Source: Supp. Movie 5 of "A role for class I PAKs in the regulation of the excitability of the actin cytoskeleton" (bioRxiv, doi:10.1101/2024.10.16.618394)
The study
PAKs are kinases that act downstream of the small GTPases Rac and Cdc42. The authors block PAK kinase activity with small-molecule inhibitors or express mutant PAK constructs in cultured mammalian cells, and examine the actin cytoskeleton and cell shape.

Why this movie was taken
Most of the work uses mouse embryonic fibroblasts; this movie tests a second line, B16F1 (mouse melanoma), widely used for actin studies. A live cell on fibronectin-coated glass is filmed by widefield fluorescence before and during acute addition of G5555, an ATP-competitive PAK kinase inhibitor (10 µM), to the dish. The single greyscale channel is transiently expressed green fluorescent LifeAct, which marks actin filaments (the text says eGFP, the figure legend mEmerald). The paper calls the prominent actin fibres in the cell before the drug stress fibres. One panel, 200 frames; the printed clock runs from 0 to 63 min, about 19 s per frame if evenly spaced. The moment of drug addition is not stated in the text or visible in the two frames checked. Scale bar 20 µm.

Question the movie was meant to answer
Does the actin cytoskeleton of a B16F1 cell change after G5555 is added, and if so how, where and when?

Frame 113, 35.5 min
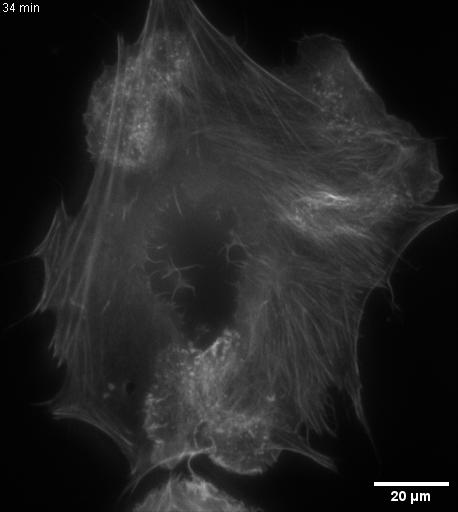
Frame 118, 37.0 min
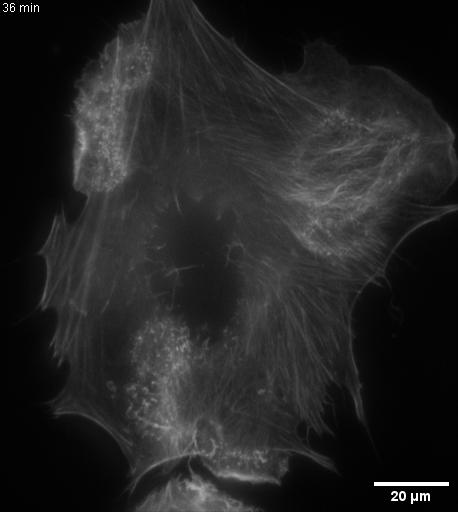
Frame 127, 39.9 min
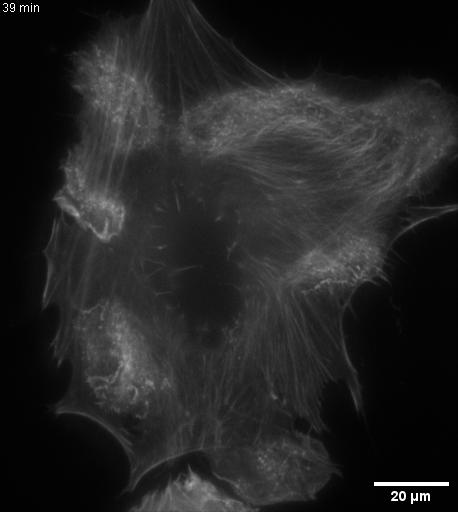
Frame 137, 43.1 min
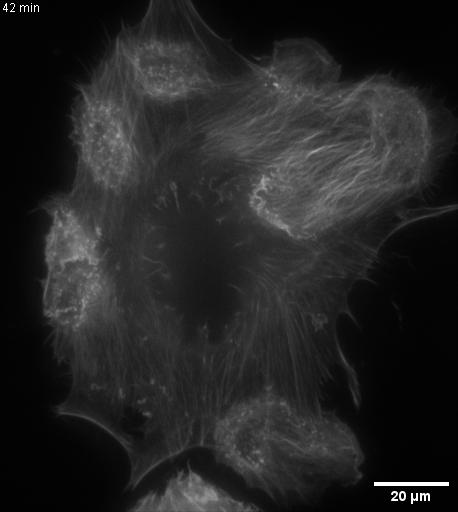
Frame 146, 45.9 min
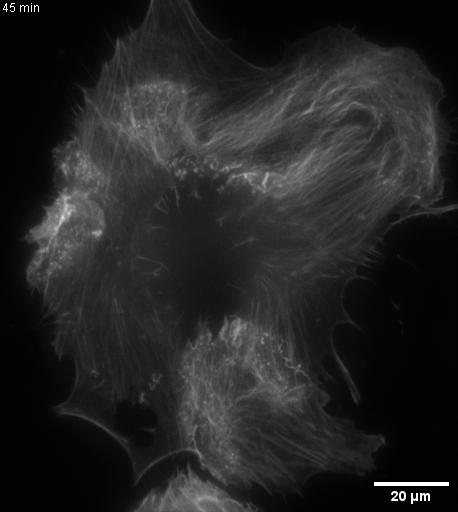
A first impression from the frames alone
A wave that reaches the margin appears to return inward, as if reflected. Seen: the lower front crosses the edge bundle at 35.5-37.0 min, fills the new lobe by 39.6-41.2 min, becomes a ring by 43.1 min and then spreads inward to the rim of the central area by about 46 min. The upper-right fan shows a similar outward then inward sequence. Established: waves in simple excitable media usually die at a boundary. Inference: return could mean a short refractory period, renewed firing triggered by membrane tension or by the new protrusion, or a bistable state that retreats from the edge. This goes beyond simple re-entry into cleared cortex.

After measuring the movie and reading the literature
One actin wave stalls at edge, then returns
In one melanoma cell given a PAK inhibitor, one of three wave regions measured showed a clear return: the wave ran outward, pushed out a lobe, mostly faded but left a fragment there, and an inward wave then spread from that lobe toward the cell centre.

Two limits come first. The return is clear in one of three measured regions of one cell, and its cause cannot be tested with a single actin channel.

In that region, the lower lobe, the sequence is real. After PAK inhibition a wave runs outward at about 8 µm/min, crosses the concave edge bundle and pushes out a lobe. Signal stays near the edge in frames 118-138, then an inward front leaves at similar speed and reaches the central area by frames 144-148. Velocity direction, measured separately, changes from outward to inward between frames 125 and 131.

Is this one wave turning round? Most of it is not. The left lobe falls to a third of its brightness, and the lower middle also fades. What remains is a puncta-rich patch 7-10 µm inside the edge, bright for a total of about 6-7 min, with short dips at two of three points, against 3-4 min for ordinary inner passes. Outgoing wave and inward ring form one space-time object at thresholds 10-28, while two successive lower-left waves do not connect. But the link breaks at 30, a second control box connects at 10 and 15, and the narrowest bridge lies to the right of the later ring. I favour a surviving fragment that reopens (60%); a new focus in the same lobe (20%) is the main rival. Gap timing fits both.

Return is not the rule. At lower left, waves run out and fade, and the next starts further in. At upper right, kymographs zigzag, yet the outer fan never goes quiet and motion is weak or sideways. None of five other movies shows the same event; one fibroblast, in Supp. Movie 3, shows fronts retreating from the margin as a large domain contracts.

The paper's Fig. 3E plots recurrence at one spot, and its text reports splitting and protrusion at the edge; return was not found in passages read. Circular dorsal ruffles are already known to reverse near the edge and nucleus, stall or decay, and have been described as reflecting from boundaries. Dictyostelium waves cycle between expansion and retraction. So the premise that return is surprising is largely answered for related waves. What is left is small: here the returning ring expands over cortex back at baseline brightness instead of contracting. Whether that cortex had regained excitability, and whether tension, protrusion, neighbour contact or bistability is responsible, is untested. A PIP3 or PAK1 reporter in the lobe would decide whether the patch stays on.

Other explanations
1. Independent later focus in the lobe (about 20%). For: signal minimum at frame 129, link lost at 30 and above, off-centre bridge, and the gap trend fits equally. Against: continuity from 10 to 28 where the lower-left pair is unconnected.
2. Bistable front reversal as in circular dorsal ruffles (about 15%). For: known reversal 5-10 µm from the edge, similar distance here, retreat in Supp. Movie 3. Against: the ring here expands instead of contracting.
3. Arrival from elsewhere or a sideways sweep (about 5% for the lower lobe; leading rival at upper right). Against, lower lobe: inner cortex has little signal at frames 125 and 128.
4. Artefact: unlikely. No zero-difference frame pairs after 66; opposite motions in different parts at once; lower-lobe means about 30-100 of 255.
5. As triggers, tension, protrusion or neighbour contact: untested.

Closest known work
NEAREST, PMC4289068 (opened): circular dorsal ruffles in fibroblasts reverse at nucleus and cell edges, decay or split, stall near the edge, recur; authors call it reflection from boundaries. PMC5481797 (opened): reversal usually 5-10 µm short of the edge, then contraction; bistable model; stalled fronts at the edge. Left as new: in one PAK-inhibited B16F1 cell, the inward wave starts from the lobe the outgoing wave made and expands over baseline cortex instead of contracting.
PMC3199247 (opened): Dictyostelium waves cycle between expansion and retraction; compact patches split into flanking fronts. PMC2851664 (opened): waves change direction. PMC3206032 (opened): ventral waves in B16-F10, fibroblasts and U2OS; no margin return in the passages read. PMC4974638 (abstract only): theory of excitable waves that reflect from boundaries.

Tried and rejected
Counting puncta as local maxima did not isolate the patch, because stress fibres give maxima too. Texture energy was dominated by fibres and edge band. Radial sector kymographs overstate reversal at upper right because sideways motion also makes zigzags. Second connectivity control (frames 103 and 150, right side) connected at 10 and 15, not at 20, so only mid-range thresholds carry weight. A full tally of margin arrivals with outcomes was not made.

